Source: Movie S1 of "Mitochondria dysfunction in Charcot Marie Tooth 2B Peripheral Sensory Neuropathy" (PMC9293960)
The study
The authors ask how the V162M mutation in the GTPase Rab7, which causes the peripheral sensory neuropathy Charcot-Marie-Tooth 2B, affects the shape, movement and membrane potential of mitochondria. They use patient fibroblasts and cells from a knockin mouse, comparing wild-type (+/+), heterozygous (fl/+) and homozygous (fl/fl) animals.

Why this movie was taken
It is the wild-type (+/+) member of a set of three, one per genotype, used to follow mitochondria along axons. Dorsal root ganglion sensory neurons from E18 mouse embryos were cultured on poly-L-lysine and imaged live after 4 to 7 days in vitro. Red is MitoTracker Red FM, which labels mitochondria; nothing else is labelled. No drug treatment is mentioned. Single panel, 63X objective; by the methods, one frame every 2 s for 2 min (60 frames). No clock or scale bar is printed, and the frames do not mark which end is towards the cell body.

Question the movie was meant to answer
Do mitochondria in wild-type sensory axons move, and if so how many, in which direction and how fast?

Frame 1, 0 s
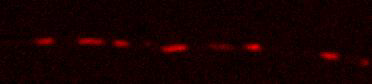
A sensory neuron's axon is too long for its distal parts to rely on ATP and calcium buffering from the cell body, so it spaces mitochondria along its length. From other work, kinesin-1, coupled through Miro and TRAK adaptors, carries them outward on microtubules and dynein carries them back, while anchors such as syntaphilin hold many in place. Rab7, best known on late endosomes, also touches mitochondria at contacts that influence their fission, which is why a neuropathy mutation in it could disturb their shape or transport. This wild-type axon supplies the baseline: how many mitochondria move, which way and how fast.

MitoTracker shows about seven well-stained mitochondria and two faint ones strung in single file, marking the course of an otherwise unlabelled axon. They are short rods lying along the axon, as expected in a narrow process with lengthwise microtubules, and they are separate rather than networked, with uneven gaps between them. Dye uptake depends on membrane potential, so the bright ones are probably well polarized; the faint ones could be less polarized, thinner or out of focus. A single frame cannot tell docked mitochondria from travelling ones, and because the cell body's side is unmarked, any movement cannot yet be called anterograde or retrograde.

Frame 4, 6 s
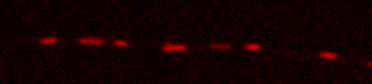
Most of the axon's mitochondria stay put while two begin to move, a pattern that fits a docked majority and a small motile pool. The mitochondrion at one end of the row wavers, then between 4 and 6 s shifts toward its nearest neighbour by roughly a fifth of its own length. At the opposite end, the small mitochondrion creeps and then slips partly out of the imaged stretch, heading the same way along the axon. The organelles between them only jitter, so drift of the whole axon cannot explain either shift.

The slow start and quicker last step could reflect motors gaining a productive grip on microtubules against tethers or opposing motors, but so short a run cannot separate kinesin from dynein. The faintest spot, in the gap mid-row, stands clear of background at 0 s and is gone by 2 s, so it is probably a real small organelle that moved quickly or left focus. The long mitochondrion beside it is about 5% brighter at 2 s and reaches slightly farther toward where the spot lay, so the spot may have slid alongside, but so small a gain does not prove it. The other faint mitochondrion persists, and its brief beaded look at 4 s does not last, so it is no evidence of fission.

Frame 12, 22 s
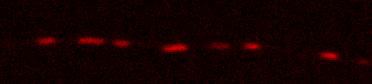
The axon keeps its main row of mitochondria docked, while the only clear traffic is at the end where the small mitochondrion had slipped from view. A small mitochondrion lingers there at the edge of the imaged stretch until about 16 s, then by 18 s has come in toward the row as a dim, drawn-out body, and it holds about there through 22 s. If it is the same organelle, it paused and reversed. In other axons such reversals are common, probably because kinesin and dynein share the cargo and activity switches between them. It looks dimmer than before, so a different mitochondrion, or the same one partly out of focus, is also possible.

The mitochondrion at the opposite end rocks back and forth by about a tenth of its length and ends slightly back from its 6 s position. Its earlier shift therefore now looks more like wobble on a tether than the start of a sustained run. The others hold position, with no lasting sign of fission or fusion.

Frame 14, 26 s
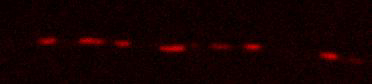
The axon's small, dim mitochondrion keeps travelling toward the row, strengthening the case for an active run. It covers roughly half its length or more by 24 s, then at 26 s is a fainter streak whose leading edge is closer to its docked neighbour. The streak could be a thin organelle stretched by motor pull or slipping out of focus; its dimness alone does not show lost membrane potential.

The long mid-row mitochondrion shifts about a tenth of its length in the same direction, mostly by 24 s, while the next organelle ahead edges slightly the opposite way. Whole-axon drift therefore does not explain the shifts, which probably reflect tethered wobble.

A faint extension trails the long mitochondrion at 24 s, and a separate faint spot sits there at 26 s. A small fragment may have pinched off, or a dim mitochondrion may have emerged from beside it. The signal is too near background to call fission. The rest remain docked.

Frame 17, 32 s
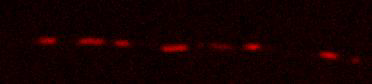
The axon's one clear traveller stalls. The small mitochondrion draws in from a faint streak at 26 s to a compact spot by 28 s, then barely advances through 32 s. Its two ends move inward around a nearly fixed centre, so the forward reach at 26 s was probably a brief stretch, with motors pulling the front while the rear lagged, rather than sustained travel. Tilting or a focus change could look similar. The earlier idea of an active run therefore weakens to a short advance followed by a pause.

The long mid-row mitochondrion steps back by a little under a tenth of its length between 28 and 30 s and stays there, undoing much of its earlier shift while its neighbours hold position. That back-and-forth fits a docked organelle with slack in its tether. The faint spot beside it flickers but recurs nearer the dim neighbour, so it is probably a real small organelle creeping away from the long one, opposite to the traveller's advance. Slow travel that way hints that this axon carries traffic in both directions. Whether the spot came from the long mitochondrion by fission or only passed it remains unproven.

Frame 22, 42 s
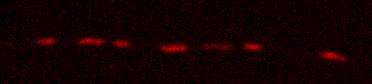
The axon's small mitochondrion resumes its run and reaches its docked neighbour. It edges forward by 34 s and slips back by 36 s, then advances at every step from 38 to 42 s, covering about one neighbour's length in 6 s. The neighbour stays in place, so the small organelle closes the gap, probably because one motor type has won out after the stall. At 42 s their signals join into one longer, tapered body. They could be fusing through mitofusins and OPA1, touching briefly or passing alongside; with one dye at this resolution, contact does not prove shared membranes or matrix.

Mid-row, the faint spot reaches the near end of the dim mitochondrion by 34 s and stays there. It has travelled about a rod length in 8 s since it first stood apart from the long mitochondrion, away from it and opposite to the other traveller. The dim mitochondrion's signal is about a tenth higher afterwards, as expected if a small organelle had joined or overlapped it. So the axon probably carries small mitochondria both ways, although this one is faint. The others remain docked.

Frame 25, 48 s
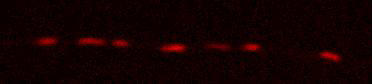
The axon's traveller completes its run and stops at its docked neighbour. Between 42 and 44 s the small mitochondrion's dim trailing end draws in by roughly a quarter of the joined body's length. The trailing half of that body brightens while its leading end stays put, as expected if the small organelle slid into overlap with the neighbour. From 44 to 48 s they remain one evenly stained, slightly bent rod, and nothing emerges ahead of it. Staying together makes a brief touch less likely, though a stalled organelle lying alongside would look the same. The rod is shorter than at 42 s, so this is no simple end-to-end joining: either it compacted after fusing, or the two overlap side by side. Separation later would argue against complete fusion.

Another organelle is probably entering from the opposite end of the axon. A dim streak lies just beyond the far end of the row at 46 s only, and by 48 s it is gone while the end mitochondrion is about 15% brighter. A small, fast mitochondrion sliding into overlap would do this, and it would be moving opposite to the traveller; a tilt of the end mitochondrion could add to its brightening. The rest of the row stays docked.

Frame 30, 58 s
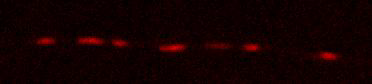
The axon's traveller is still not settled against its docked neighbour. The bright body keeps its front edge in place, but from 50 s its rear end thins into a dim tail, which reaches farthest back by 52 s, roughly a quarter to a third of the body's length. The tail draws in by 56 s, and by 58 s leaves a short, straight rod. The small mitochondrion probably slipped partway back along its neighbour and then forward again, as its motors switched direction; TRAK complexes rebuilt in vitro avoid a simple tug-of-war (PMC10011603). This favours overlap over completed fusion, though a tubule pulled from a fused organelle would look similar. A faint haze ahead of the rod at 58 s could be the small organelle emerging on the far side.

The organelle from the opposite end keeps coming, against the traveller's direction. At 50 s a dim streak bridges the gap after the end mitochondrion, which has lost much of its extra brightness. At 52 s the next docked mitochondrion brightens at its near end, and by 58 s the bright patch has crept about half that mitochondrion's length farther on. A small mitochondrion sliding alongside it, slowed after a fast entry, fits best; matrix contents shifting inside one organelle would not explain the streak. The others stay docked.

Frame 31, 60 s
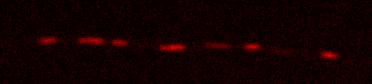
The axon's small traveller has probably broken free of its docked neighbour and set off along the row. The faint haze ahead of the rod at 58 s is gone by 60 s, while a dim, drawn-out streak now lies in the previously empty gap, closer to the next mitochondrion ahead. The rod stays behind, slightly more compact and about 12% dimmer, as expected if an overlapping organelle had left. If haze and streak are the same organelle, it covered well over one rod length in 2 s, several times faster than its approach, as if a tether or opposing motors had let go. Its stretched, dim look fits movement during the exposure or a thin body, so it need not mean lost potential.

This separation argues against complete fusion and favours passing alongside or a transient "kiss-and-run" contact. A tubule pulled off the rod remains possible. At the other side of the row, the bright patch creeping against this direction has reached the far part of its docked mitochondrion. The end mitochondrion there rocks again by about a tenth of its length; the rest stay docked.

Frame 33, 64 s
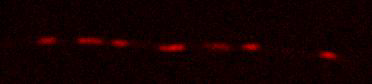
Two small mitochondria now probably run toward each other along the axon. The traveller has crossed the gap and passed the next docked mitochondrion. The dim streak is gone by 62 s, just as that mitochondrion bulges on one flank and gains nearly a fifth in signal. By 64 s the bulge and the extra signal are gone, while the dim mitochondrion just beyond is broader and about a quarter brighter. Signal handed from one docked organelle to the next in 2 s fits a small mitochondrion on a sustained run by one motor type. It leaves little room for complete fusion; two unrelated focus changes in this order would be a coincidence.

The opposing organelle has left the mitochondrion it was creeping along. At 62 s a faint bridge fills the short gap ahead of it and the next small docked mitochondrion is about a tenth brighter. At 64 s that one is still slightly brighter, while a dim haze reaches into the wide gap before the long mid-row mitochondrion. It has speeded up after its slow creep, though the haze is faint. The rest of the row remains docked.

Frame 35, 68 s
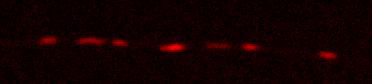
The axon's two opposing travellers probably both reach the long mid-row mitochondrion between 64 and 66 s. The dim mitochondrion loses its extra signal by 66 s, when the long one gains a weak extension on the side facing it, about a fifth of its length. At the same time the long mitochondrion reaches slightly farther toward the haze seen on its other side at 64 s. Its total signal jumps by almost a fifth and stays up at 68 s. That rise is roughly the sum of what the two small organelles had added to the mitochondria they passed, so two arrivals fit better than one. By 68 s the extension has drawn in and the long mitochondrion is distinctly brighter through its centre and nearer half.

The first traveller therefore moved in one direction for several frames, passing docked mitochondria without evident capture. The long mitochondrion tilting into focus could also brighten it, but would not explain the stepwise signals on either side. Brightening alone shows neither fusion nor higher membrane potential. The rest stay docked.

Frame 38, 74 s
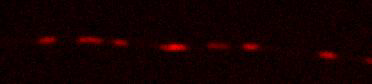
A second mitochondrion is probably arriving by the route the first traveller used. Only a trace of MitoTracker signal shows at that edge of the imaged stretch at 72 s, but by 74 s a distinct tip has come in, with about half a typical rod length visible. It moves toward the row, in the first traveller's direction. It could still be an organelle wobbling just outside the imaged stretch, as one lingered there earlier.

The two travellers that met at the long mid-row mitochondrion probably stay there. Its signal remains about a fifth above its 64 s level through 74 s, and nothing clear emerges on either side. Its bright patch, strongest in the nearer half at 68 s, becomes more central and even by 74 s, with little change in length. The small organelles may be sliding past each other alongside the long one, or fusion may have begun mixing contents; a tilt could look similar. The rest stay docked, with only small jitter.

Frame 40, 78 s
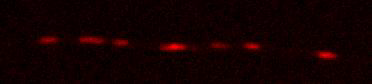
The axon now carries a second mitochondrion in on a sustained run, making the wobble considered at 74 s unlikely. By 76 s a whole, dim organelle lies in the gap before the first docked mitochondrion. By 78 s the gap is empty, while the docked mitochondrion is about a third brighter and reaches slightly farther on its far side. The newcomer has probably slid into overlap with it, because loss of focus would not add that signal. Unlike the first traveller, it covers roughly a rod length or more per 2 s without a visible stall, as expected if one motor type dominates.

On the side facing this arrival, the long mid-row mitochondrion shows a faint tail at 76 s, and at 78 s a small spot stands just off that end. The organelle that came from the opposite end of the axon has probably worked along the long mitochondrion in about 10 s and is emerging in its original direction. The first traveller slipping back, or a thin tubule, would look similar. If the first reading is right, this axon moves mitochondria both ways past the same docked organelle; anterograde or retrograde remains unknown. The rest stay docked.

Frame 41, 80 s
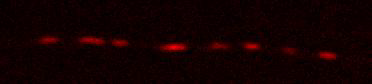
The second traveller has passed its first docked neighbour without stopping and is already about halfway across the next gap. A dim, compact mitochondrion now lies where nothing showed at 78 s, while the docked rod has lost its slight extension and its extra signal and stays in place. This supports the brief overlap inferred at 78 s. The newcomer advanced by about two rod lengths in 2 s, and its pass took only a frame or so, against roughly 18 s for the first traveller at the same spot. The docked organelle is therefore no fixed roadblock; the first traveller's delay probably reflected its own motors or a temporary tether. So quick a pass leaves little room for complete fusion.

The long mid-row mitochondrion has lost the spot beside it and nearly a tenth of its signal, as expected if the opposing organelle has left; where that organelle now lies is unclear, perhaps beside the dim mitochondrion. The long one is still somewhat brighter than at 64 s, so the first traveller probably remains there. The rest stay docked.

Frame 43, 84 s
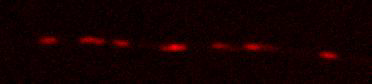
The axon's second traveller keeps its direction but slows, crossing the rest of the gap and reaching the next docked mitochondrion. It moves roughly two-thirds of a rod length by 82 s, when it is a compact body still clearly separate, and slightly more by 84 s, when it trails from the docked rod as a dim tail. It had covered about two rod lengths between 78 and 80 s, and the first traveller crossed this gap faster. The slowdown starts in the open gap, so contact with the docked organelle probably did not cause it; fewer engaged motors, an opposing motor or a change of microtubule track could. Touching end to end does not establish fusion.

The dim mitochondrion ahead gains a faint extension toward that rod at 84 s, clear of background. It could be a thin tubule, but the opposing organelle leaving the dim mitochondrion in its original direction fits better; the second traveller is still arriving on the rod's other side. The other mitochondria stay docked, and the long mid-row one stays brighter than at 64 s, so the first traveller probably remains there.

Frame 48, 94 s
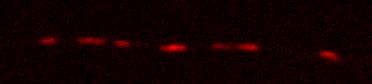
The axon's second traveller lingers at the docked rod and is now working past its front. Its trailing tail is gone by 86 s while the rod stays in place and brightens by nearly half, as if the small organelle slid alongside. The rod stays brighter for about 8 s, its rear end draws in slightly by 92 s, and by 94 s its front reaches about a quarter of a rod length farther, bridging to the dim mitochondrion ahead. The delay, after the quick pass at the first rod, suggests intermittent motor engagement. Bridging does not establish fusion.

Meanwhile the opposing organelle probably passes the other way. The rod is brightest at 86 s; at 88 s it loses part of that gain as a faint haze appears in the gap behind. At 90 s the mitochondrion beyond has a weak extension facing the haze, and by 94 s it is about a fifth brighter and reaches farther on its far side. A reversed second traveller would not explain this, because the rod keeps the signal that traveller added. The opposing organelle is probably the one that emerged from the long mitochondrion at 76–78 s, or the faint spot that joined the dim one at 34 s. The others stay docked.

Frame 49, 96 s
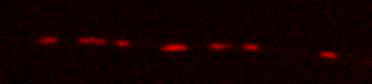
The axon's second traveller has probably left the docked rod and slid into overlap with the dim mitochondrion ahead, keeping its original direction. The bridge seen at 94 s is gone: the rod's front draws back and it loses about a quarter of its signal, while the dim mitochondrion becomes almost half brighter and a clear gap opens between them. Signal lost on one side as it appears on the other fits a small organelle moving one to two rod lengths in 2 s, a return to fast travel after its delay. This rules against a reversal and against complete fusion with the rod. The two docked organelles could instead have touched and recoiled, but dye moving between them so fast is less likely.

The opposing organelle probably leaves the imaged stretch at the same time. The mitochondrion nearest the entry side loses its lengthening and its extra signal, and a faint patch shows beyond it, near the edge. Continued travel in the direction opposite to the second traveller's fits this sequence better than a new arrival. The rest stay docked.

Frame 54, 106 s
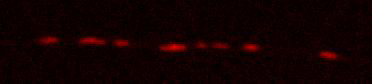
The axon's second traveller has probably emerged from the dim mitochondrion in its original direction, then stalled in the gap before the long mid-row one. By 98 s the dim mitochondrion's front reaches roughly half a rod length farther, while its rear end stays put. This extension narrows off at 100 s and is a separate spot by 102 s, after which it barely advances through 106 s. The dim mitochondrion itself also loses the brightness it gained at 96 s, as expected if that signal belonged to an overlapping organelle that left. This supports passage over complete fusion or a focus shift, and the stop in open axon suggests disengaged or opposed motors rather than contact with a docked neighbour.

Fission of one stretched organelle would look similar, especially as a faint spot joined the dim mitochondrion early on.

The rest stay docked, and nothing follows the faint patch seen at the entry side at 96 s, as expected if it was an organelle leaving. The long mitochondrion dims by about 5% after 102 s, too little to show that the first traveller has gone. A faint streak beyond the far end at 106 s is near background.

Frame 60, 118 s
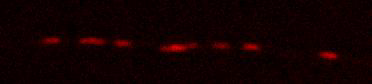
The axon's second traveller ends its stall and creeps up to the long mid-row mitochondrion, keeping its original direction. The small organelle holds still until 110 s, edges forward at 112 s, then covers roughly its own length by 116 s, far slower than its earlier fast steps. The dim mitochondrion behind stays put, so the widening gap confirms they are now separate, though it cannot distinguish passage from fission. At 116–118 s the traveller remains a dim, offset extension of the long mitochondrion, as expected for organelles touching or lying alongside; fusion is not shown.

The long mitochondrion's far end dims while its centre stays bright. The first traveller may be shifting inside the overlap, or the long one may be tilting; nothing clear emerges beyond it.

Over two minutes, this wild-type axon probably moved two small mitochondria one way and at least one the other way, in fast runs, slow creeps and pauses, past a docked majority. Without the cell body's position, anterograde and retrograde remain unresolved.

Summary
A sensory axon needs local ATP supply and calcium buffering along its length. From other work, kinesin and dynein move mitochondria along microtubules while anchors hold most in place. Here MitoTracker shows seven mitochondria, one of them dim, that keep their places in the row for two minutes, mostly jittering.

One small mitochondrion starts outward, leaves view by about 8 s, and probably returns by 18 s toward the row. It stalls (28–36 s), reaches its docked neighbour by 42 s, and lingers there. It then probably breaks away at 60 s and passes two docked mitochondria to reach the long mid-row one by 66 s. A second enters at 74 s, passes the first docked rod within a frame or two, and slows at the next (84–94 s). It probably passes the dim mitochondrion, stalls at 102–110 s, and touches the long one by 116–118 s.

A dimmer organelle probably crosses the whole stretch the other way. It enters at the far end at 46 s, creeps along the second mitochondrion (52–60 s), reaches the long one by 66 s, emerges at 76–78 s, and leaves on the entry side at about 96 s. A still fainter spot makes a short move the same way at 24–34 s. These separations argue against complete fusion at the stops, though overlap hides identity.

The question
Partly answered. Yes, mitochondria move: probably three, perhaps four, of about eleven followed, roughly a third, in one axon. Two made their long runs one way and one or two the other, so traffic was bidirectional. The entry at 74–80 s is the clearest run, with 38–44 s also clear. The gap crossings at 60–66 s and the opposing run depend on dim streaks, backed by each docked mitochondrion brightening and dimming in turn.

Speed varied from stalls to two or three rod lengths per 2 s; the opposing run averaged about one rod length per 2 s, pauses included. If a rod is 1–2 µm, which is my guess, that average is about 0.5–1 µm/s and the fastest steps about 1–3 µm/s. Without scale or cell-body position, true speed and anterograde or retrograde direction remain unknown.

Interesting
Docked mitochondria delayed travellers differently: about 18 s against a frame or two at the first rod, while the opposing one took about 8 s at the second mitochondrion and about 10 s at the long one. Motor state or temporary tethering may matter more than obstruction. In fly axons, stationary mitochondria regularly fuse and divide with passing ones (PMC4705540), so some delays could be brief exchanges. Confidence is moderate; label single mitochondria with photoactivatable matrix protein, image faster, and compare with syntaphilin loss.

Both opposing travellers probably reach the long mitochondrion at 66 s, and its signal rises by about their combined load. At least one seems to leave again at 78 s. Whether they exchanged contents is unknown; confidence is moderate to low. Two-colour matrix photoactivation with Drp1 and Rab7 imaging, plus a potential-independent marker, would test it.

The end mitochondrion farthest from the entry side lies about a third of its length nearer the row at 116 s than at 0 s. Most of that shift came at 4–6 s, with rocking afterwards, so it fits a loose tether better than steady creep. Track it for longer with microtubules labelled, while inhibiting dynein or kinesin-1.

